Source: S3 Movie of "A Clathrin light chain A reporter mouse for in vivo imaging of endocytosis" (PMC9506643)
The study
The authors used CRISPR/Cas9 to fuse eGFP to the endogenous clathrin light chain a (Clta) of mice, as a reporter for clathrin-mediated endocytosis, and characterised it in tissues, cultured fibroblasts and the living kidney.

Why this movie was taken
It films the kidney of an anaesthetised Clta-reporter mouse by intravital two-photon microscopy through an abdominal window; a separate movie shows a wild-type kidney. Green is Clta-eGFP; red is Alexa594-labelled bovine serum albumin, injected into the tail vein after baseline imaging. Lysosomes in the tubule cells are autofluorescent and look yellow to orange even without dye. The field shows S1 proximal tubules: epithelial cells around a dark lumen, with peritubular capillaries between tubules. The lower-left inset enlarges the small boxed region. Imaging was 1 frame per second for 90 s, then one frame every 47 s for about 15 min, so playback is not uniform in time; the clock (min:s) runs from 00:01 to 15:42. The exact injection time on this clock and the scale bar length are not stated for the movie (20 µm in the related figure).

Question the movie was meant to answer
Where does the labelled albumin appear in the kidney over time, and how does its position relate to Clta-eGFP?

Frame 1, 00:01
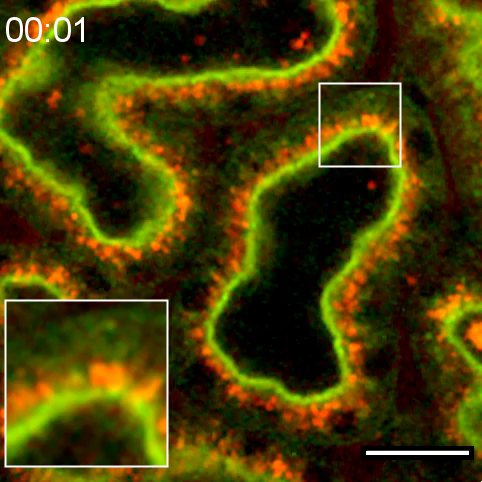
S1 proximal tubule cells recover protein that slips through the glomerular filter. Each epithelium surrounds an open lumen, carries a brush border on its apical face, and rests basally beside peritubular capillaries. From other work, the receptors megalin and cubilin bind filtered albumin between the microvilli, clathrin-coated pits internalise it, and apical endosomes pass it to lysosomes for degradation or into transcytosis. Labelled albumin injected into the tail vein should therefore appear first in capillary plasma, and then, if filtered, at the apical membrane and inside the cells.

At this moment the tubules appear to be at baseline. Clta-eGFP concentrates in a continuous apical band lining every lumen, far stronger than in the basal cytoplasm, as expected if the coated pits and vesicles are densely packed at the base of the brush border; individual pits are not resolved. Just beneath it, lysosomes form a row of granules, closely apposed to the band in the inset. Their signal is most likely autofluorescence, so it cannot be read as albumin uptake. The capillaries between tubules are nearly dark and the lumens hold only a few bright particles, perhaps shed cell material, so there is no sign yet of circulating or filtered albumin.

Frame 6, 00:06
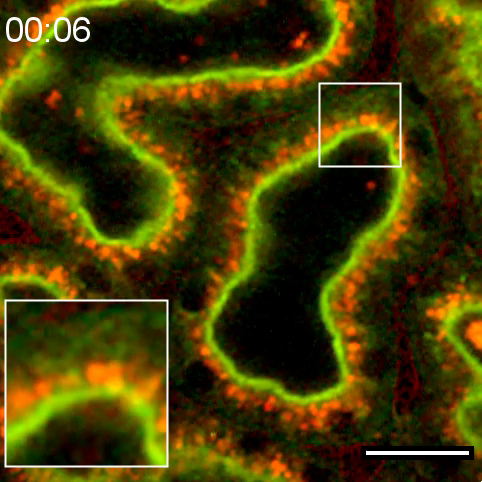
The peritubular capillaries are still essentially unlabelled, so the kidney remains at baseline. Mean Alexa594 signal inside the vessels stays flat from 00:01 to 00:05, and at 00:06 only faint, grainy outlines appear along the edges of a few of them. Tracer arriving in flowing plasma should fill a vessel rather than trace its margin, and the rise is not shared by all the vessels, so video compression explains it at least as well as a first trace of albumin. No arrival can be claimed yet, and gaps left by blood cells cannot be read from such weak signal.

The tubule cells have not visibly responded. Clta-eGFP keeps the same apical band, the subapical lysosomes keep their places, and the lumens stay dark, so there is no evidence of filtered albumin or uptake.

The luminal particles hold position for five seconds. Freely floating shed material should drift with the filtrate, so I would revise that reading: they are more likely attached material, or lysosomes of epithelium just outside the focal plane.

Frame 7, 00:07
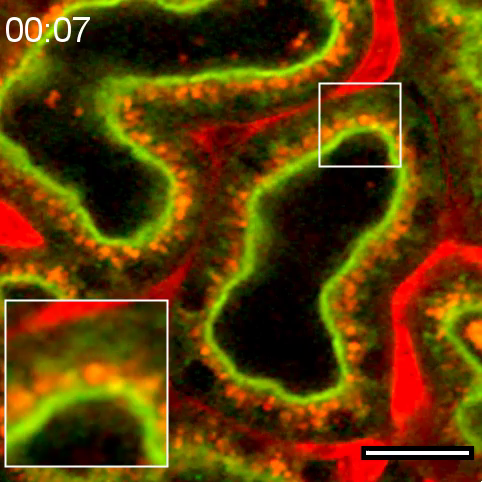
The labelled albumin bolus has now reached the cortical microcirculation. Within one second, peritubular capillaries beside several tubules go from barely visible to intensely filled with Alexa594-albumin. Only blood flow delivers tracer this fast across separate vessels; diffusion through tissue could not. Filling is uneven: wide segments saturate the display, hiding any gaps left by blood cells, while narrower branches between the tubules remain dim. Those branches may be perfused later or more slowly, or lie partly outside the focal plane.

Cortical peritubular blood has typically already passed through a glomerulus, so filtration could have begun upstream. Yet the lumens stay dark, and neither the apical Clta-eGFP band nor the lysosomes beneath it have visibly changed. Albumin is therefore at the basal side of these cells, with no sign of uptake. The faint haze around the capillaries is probably out-of-focus plasma signal, and is not enough to show leakage.

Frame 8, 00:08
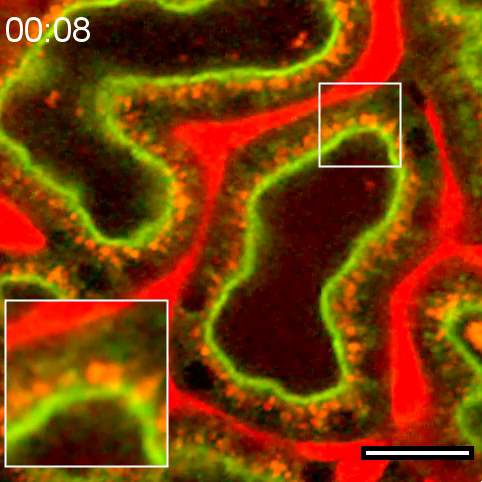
Labelled albumin has now filled the peritubular network, and the first tracer is probably reaching the tubular fluid. The branches that were dim at 00:07 are now bright and continuous around the central tubule, so they were perfused about a second later rather than being out of focus. The narrow stretch between the two large tubules is still the dimmest, perhaps because it is thin or slower to fill.

The central tubule's lumen, nearly black a second ago, now carries a faint, even Alexa594 signal, weaker in the neighbouring lumen. Most of the dark areas in the epithelium brighten as well, so plasma light scattered from the saturated capillaries contributes. The middle of the wide central lumen, however, lies much farther from any vessel than those areas and brightens to a similar degree, which favours some tracer in the fluid itself. Filtrate entering from the glomerulus would spread like this, and S1 lies just downstream. The signal could be albumin, or some free dye or labelled fragments, which filter more easily.

Neither the apical Clta-eGFP band nor the lysosomes have visibly changed, so there is no sign of uptake yet.

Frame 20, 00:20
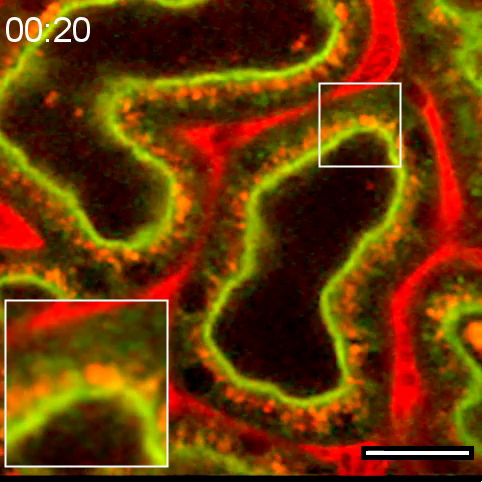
A pulse of labelled filtrate passes through the S1 tubules and subsides while the plasma bolus is diluted. Both large lumens peak together at 00:09; the neighbour holds its peak for one second longer, and both settle by about 00:12. They keep a faint residue, roughly 40% of the peak in the central lumen and 55% in the neighbour. From 00:08 to 00:09 the lumens still rose while some capillaries were starting to dim, and they then lost about half their signal within two or three seconds while the plasma stayed bright. This strengthens the case for filtered tracer over scattered plasma light, though scatter probably accounts for part of the residue. Tubular flow is the likeliest reason for such rapid clearance; some capture by the brush border is possible.

The capillaries stay labelled but no longer saturate throughout, and small dark gaps, probably blood cells excluding plasma, now show in the wide segments. The narrow stretch between the two large tubules is still dimmest, so thinness or focal depth explains it better than slow filling.

The apical Clta-eGFP band carries slightly more Alexa594 signal, perhaps from bound tracer, but the gain is no larger than the faint rise left in the lumens, so it does not establish uptake. The lysosomes have not clearly changed.

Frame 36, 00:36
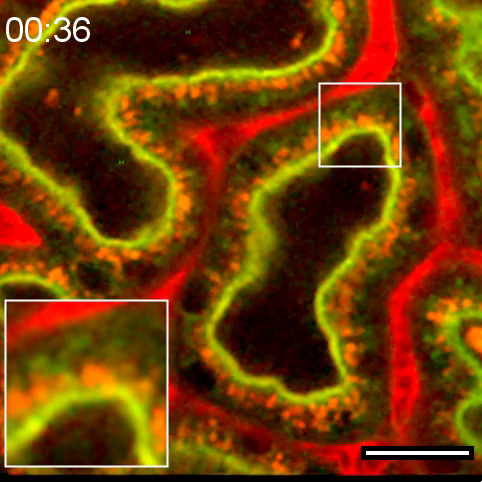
The S1 epithelium now appears to be capturing labelled tracer at its apical surface. Over these 16 s, the Clta-eGFP band gradually gains Alexa594 signal around both large lumens and in the inset, strengthening the marginal shift noted at 00:20. The lumens stay almost dark, so dilute filtrate is probably being concentrated locally, most likely as albumin binds megalin and cubilin at the base of the brush border. The overlap places tracer in the clathrin-rich zone, but cannot separate surface-bound albumin from albumin in coated pits or early endosomes just beneath.

The lysosomes form the same subapical row without a convincing gain, so delivery to them is not yet evident. The capillaries remain strongly labelled, with shifting dark gaps consistent with flowing blood cells; this retained plasma albumin can keep supplying small amounts to the filtrate. The thickened, blurred band on one side of the central tubule probably reflects an oblique wall after slight tissue movement, rather than clathrin recruitment.

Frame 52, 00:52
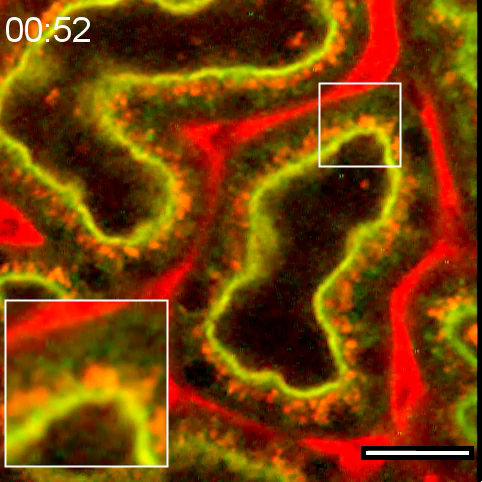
The S1 epithelium keeps adding slowly to its apical pool of tracer. Around both large lumens the Alexa594 signal in the Clta-eGFP band rises by about another 7% over these 16 s, while Clta-eGFP itself changes little and the tubular fluid stays nearly dark. Continued gain after the luminal pulse has subsided fits receptor-bound or freshly internalised albumin, supplied by a small continuing filtrate, better than tracer simply passing by.

The small tubule at the right edge is a useful comparison: its apical band keeps its Clta-eGFP-dominated balance, although labelled capillaries run beside it. Scattered plasma light or a general display shift should have affected it too. It may have received less filtrate, have a lower uptake capacity, or lie farther along its nephron.

The lysosomes show no convincing gain, so delivery to them is still not evident. Plasma remains strongly labelled, with changing dark gaps that fit continuing blood flow. The broader, softer Clta-eGFP at the tubule bends accompanies tissue drift, so it probably reflects obliquely cut walls rather than clathrin redistribution.

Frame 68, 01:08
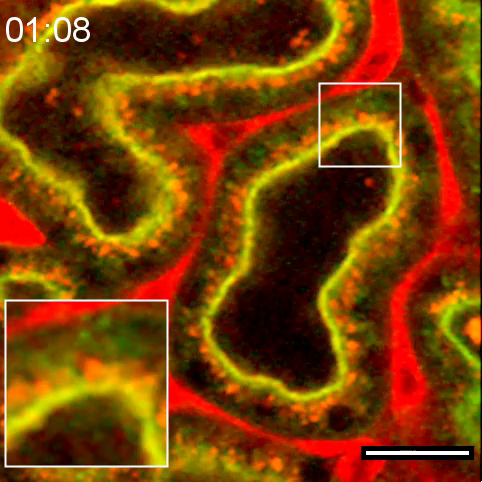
The S1 epithelium is still capturing tracer at its apical surface. Around both large lumens the Alexa594 signal in the Clta-eGFP band creeps up by a further few percent over these 16 s, continuing the slow rise, while the tubular fluid stays dark and the tubule at the right edge keeps its Clta-dominated band. This fits receptor-bound albumin or albumin in early endosomes, which cannot be told apart here. The lysosomes change outline as the focal plane shifts but do not convincingly brighten, so transfer to them is still not evident.

The thick, blurred stretch of the central tubule has narrowed to a sharp line, supporting an obliquely cut wall rather than clathrin recruitment. A round dark profile in the basal epithelium, probably a nucleus, came into view by 00:55 with the same shift.

In the inset, a Clta-eGFP spot near the basal side appears at about 00:55 with that shift and stays almost in place for some 13 s without obvious Alexa594 signal. It may be a trans-Golgi or endosomal clathrin structure, and gives no evidence of basal albumin uptake.

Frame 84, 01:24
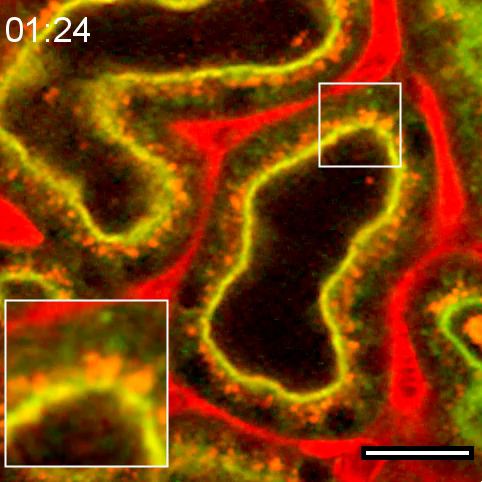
The S1 epithelium continues to load tracer into its apical, clathrin-rich zone. Around both large lumens the Alexa594 signal in the Clta-eGFP band rises by roughly another 3 to 8% while Clta-eGFP stays almost constant, so the slow gain seen since 00:20 has not stopped; the small tubule at the right edge remains Clta-dominated. The tubular fluid stays dark, so the continuing supply from plasma is probably small enough to be captured without accumulating in the lumen. From other work, proximal tubule cells internalise the membrane of their apical invaginations about every 78 s (PMC9255719), so some of this tracer is probably already inside the cells, although surface and early endosomes cannot be separated here.

Lysosomal delivery is still not evident. Some granules in the inset look larger and more distinct, but they sharpened within about 3 s and then changed little, so a brief focal shift explains them better than cargo filling lysosomes. In the wild-type kidney filmed the same way, the autofluorescent lysosomes likewise show no progressive Alexa594 gain between the bolus and 01:30.

The basal Clta-eGFP spot in the inset persists throughout. Plasma stays strongly labelled, and the shifting dark bands in the capillaries fit continued passage of blood cells.

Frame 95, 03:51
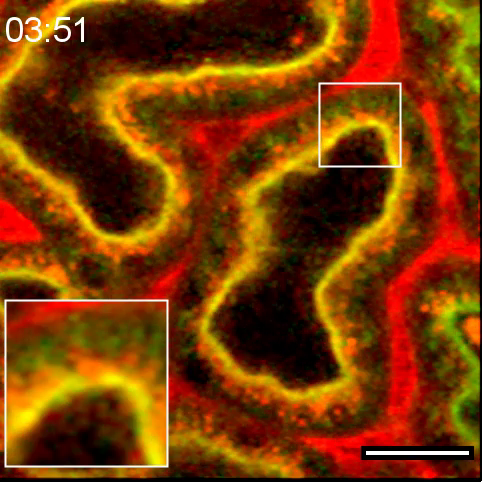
The S1 epithelium now appears to be moving captured tracer inward from its apical surface. Over these two and a half minutes the zone just beneath the Clta-eGFP band fills with a diffuse, finely granular Alexa594 signal that bridges the former gap to the lysosomes, clearest in the inset at 03:51. The band itself gains little: around the central lumen its Alexa594 signal has almost levelled off, and part of its shift toward tracer comes from Clta-eGFP dimming by several percent, probably through bleaching or focus. The subapical gain builds over successive 47 s frames while the lumens stay dark. Clta-eGFP itself remains apical, so the tracer is beginning to extend beyond the clathrin-rich zone, probably as albumin leaves coated vesicles for subapical endosomes.

The focal plane also shifted: capillaries narrow and dim, and one wall of the central tubule blurs. Defocused autofluorescent lysosomes could therefore add to this haze, but the tubule at the right edge keeps its Clta-dominated band. A few ring-like profiles in the basal part of the central tubule may be large endosomes or lysosomes, though one lies where a nucleus-like dark profile had been and may be only a granule over it; delivery to lysosomes remains unproven.

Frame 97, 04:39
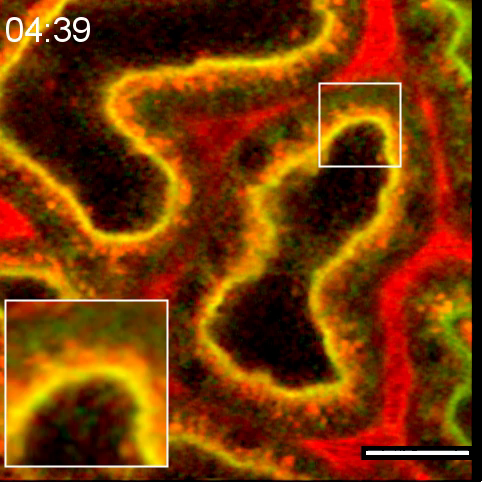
The S1 epithelium now holds tracer in a more continuous subapical layer. In the inset, the patchy granular Alexa594-rich signal of 03:51 has joined into a nearly unbroken rim just basal to the Clta-eGFP band, and a similar rim follows much of both large lumens. Clta-eGFP stays apical and the basal cytoplasm gains little tracer, so albumin is probably gathering in apical endosomes after clathrin uncoats. The band still overlaps Alexa594 while the lumens stay dark, which fits capture continuing as cargo moves inward.

This is a single 47 s step with another focal shift: thin capillaries blur and dim while the widest remain at the display ceiling. That pattern fits defocus, but clipped vessels could hide some fall in plasma albumin, so partial clearance is not excluded. A dark, probably nuclear, profile appears in the central tubule's wall. Some of the rim could therefore be lysosomes entering the plane. The basal ring-like profiles are no longer distinct, so they cannot be used to follow delivery. The right-edge tubule stays Clta-dominated, arguing against a general rise in Alexa594 signal.

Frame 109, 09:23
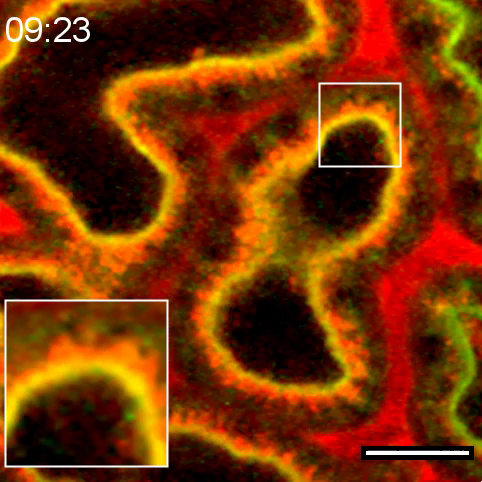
The S1 epithelium keeps loading tracer into the compartments beneath its apical membrane. Over nearly five minutes the Alexa594-rich layer gradually becomes brighter and thicker around both large lumens, and in the inset its basal edge grows into blunt projections reaching the depth of the baseline lysosomes. In the Clta-eGFP band itself the tracer signal has stopped rising, while Clta-eGFP remains a narrow apical line that has dimmed by roughly a tenth, probably from bleaching or focus. The two signals are separating into adjacent layers: clathrin at the entry site, cargo deeper. This fits albumin passing into endosomes and probably now lysosomes. Granules at lysosome depth gain Alexa594 signal in the large tubule but not in the right-edge tubule, and the lysosomes of the wild-type kidney gain it over the same minutes, although autofluorescence and the lack of a lysosomal marker leave the final step unproven.

The steady gain makes lysosomes drifting into focus an insufficient explanation for the rim seen at 04:39. The right-edge tubule still shows a Clta-dominated band. Dark lumens beside labelled capillaries fit efficient capture of a small continuing supply.

The central tubule's waist fills with hazy apical signal and nearly divides its lumen, more likely a grazing cut through the wall than closure.

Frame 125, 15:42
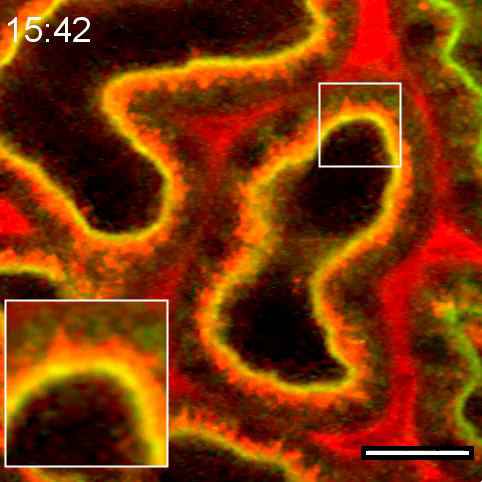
The S1 epithelium continues to accumulate tracer just beneath its apical membrane, though this last stretch adds only modestly to what was there at 09:23 and shows no clear gain after about 12:32. The Alexa594-rich layer becomes somewhat stronger and more continuous around both large lumens, while Clta-eGFP stays in its narrow apical band. The layer is now close to the display ceiling, so the apparent plateau may partly hide further uptake. Clathrin is probably recycled at the entry site as uncoated vesicles deliver albumin to endosomes and perhaps lysosomes. The layer's basal projections change shape between frames, so they may be endosomes or lysosomes crossing the focal plane, and none can be followed as a single delivery event.

The deeper cytoplasm shows no clear tracer build-up, so transcytosis is not evident, although sparse or fast carriers could be missed. Plasma remains labelled and the lumens dark, consistent with continuing low-level filtration and efficient capture. The right-edge tubule stays Clta-dominated, with at most a slight late shift toward tracer.

The central tubule's lumen reopens at its waist by 12:32, with some haze returning by 15:42, supporting a grazing cut rather than closure.

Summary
S1 proximal tubule cells recover filtered protein through a clathrin-rich apical zone; from other work, megalin and cubilin bind albumin there (PMC9255719). At 00:01 Clta-eGFP lines each lumen above a row of autofluorescent lysosomes. Labelled albumin fills the peritubular capillaries at 00:07–00:08. A faint tracer pulse peaks in both large lumens at 00:09–00:10 and settles to a weak residue by about 00:12, probably carried by filtrate flow. From 00:20 to 01:24 tracer rises slowly and steadily within the Clta-eGFP band while the lumens stay nearly dark, consistent with receptor binding and early uptake. By 03:51 the band has almost stopped gaining and tracer extends beneath it; by 09:23 it forms a thick subapical layer, slightly stronger by 12:32 and then level, close to the display ceiling. Clta-eGFP stays apical throughout, so cargo probably moves inward into endosomes, and perhaps lysosomes, while clathrin is reused at the entry site. Plasma remains labelled, so continuing low-level filtration could supply the later gain.

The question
The movie answers this partly. Labelled albumin appears first in peritubular capillaries (00:07–00:08), with a brief, faint signal in the lumens (from 00:08, strongest at 00:09–00:10). It then overlaps the apical Clta-eGFP band (marginal at 00:20, clear at 00:36 and still rising at 01:24), and finally collects just basal to it (03:51, 09:23, 15:42), with some overlap remaining. The wild-type kidney shows the same order without eGFP: an apical rim that fills over the first 90 s, then a deeper gain. The sequence is therefore not a product of eGFP signal. This fits clathrin-mediated uptake but does not prove it: individual pits are not resolved, surface-bound and internalised tracer cannot be separated early on, and uptake was not blocked. Signal at lysosome depth rises after about 3 min in both kidneys, so lysosomal delivery is likely but uncertain because of autofluorescence, the adjacent subapical layer and focal drift; transcytosis was not seen.

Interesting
1. Neighbouring tubules differ in uptake. The Alexa594-to-Clta ratio of the apical band rises from about 0.7 to 1.3 in the large tubules, but only from about 0.7 to 0.9 in the small right-edge tubule; another at the upper right also stays Clta-dominated. They may be later segments, receive less filtrate or have fewer receptors. Being S2 alone may not explain it, since labelled albumin reached virtually all S1 and S2 segments within minutes in cleared mouse kidneys (PMC9255719). The difference is fairly certain, its cause unknown. Test: co-inject a freely filtered tracer, then stain the same tubules for megalin and segment markers.

2. The luminal pulse lasts only a few seconds. The two lumens peak together to within the 1 s sampling, the central one filling slightly ahead and falling about a second sooner, perhaps reflecting path length or single-nephron flow. Moderately sure of the pulse, less of the offset; free dye, fragments or scattered plasma light could contribute, and the profiles might belong to one folded tubule. Test: compare size-purified albumin with inulin or free dye, imaging faster.

3. The Clta-eGFP band shows no expansion as cargo accumulates, and dims by roughly 5–15%, probably from bleaching or focus. This suggests constitutive endocytic capacity rather than clathrin recruitment on demand, and fits the rapid membrane turnover known in these cells (apical invaginations internalised about every 78 s; PMC9255719). Low confidence, because focal drift and dimming hide modest changes. Test: spectrally unmixed Clta-eGFP measurements in drift-corrected stacks across albumin doses, with saline controls.

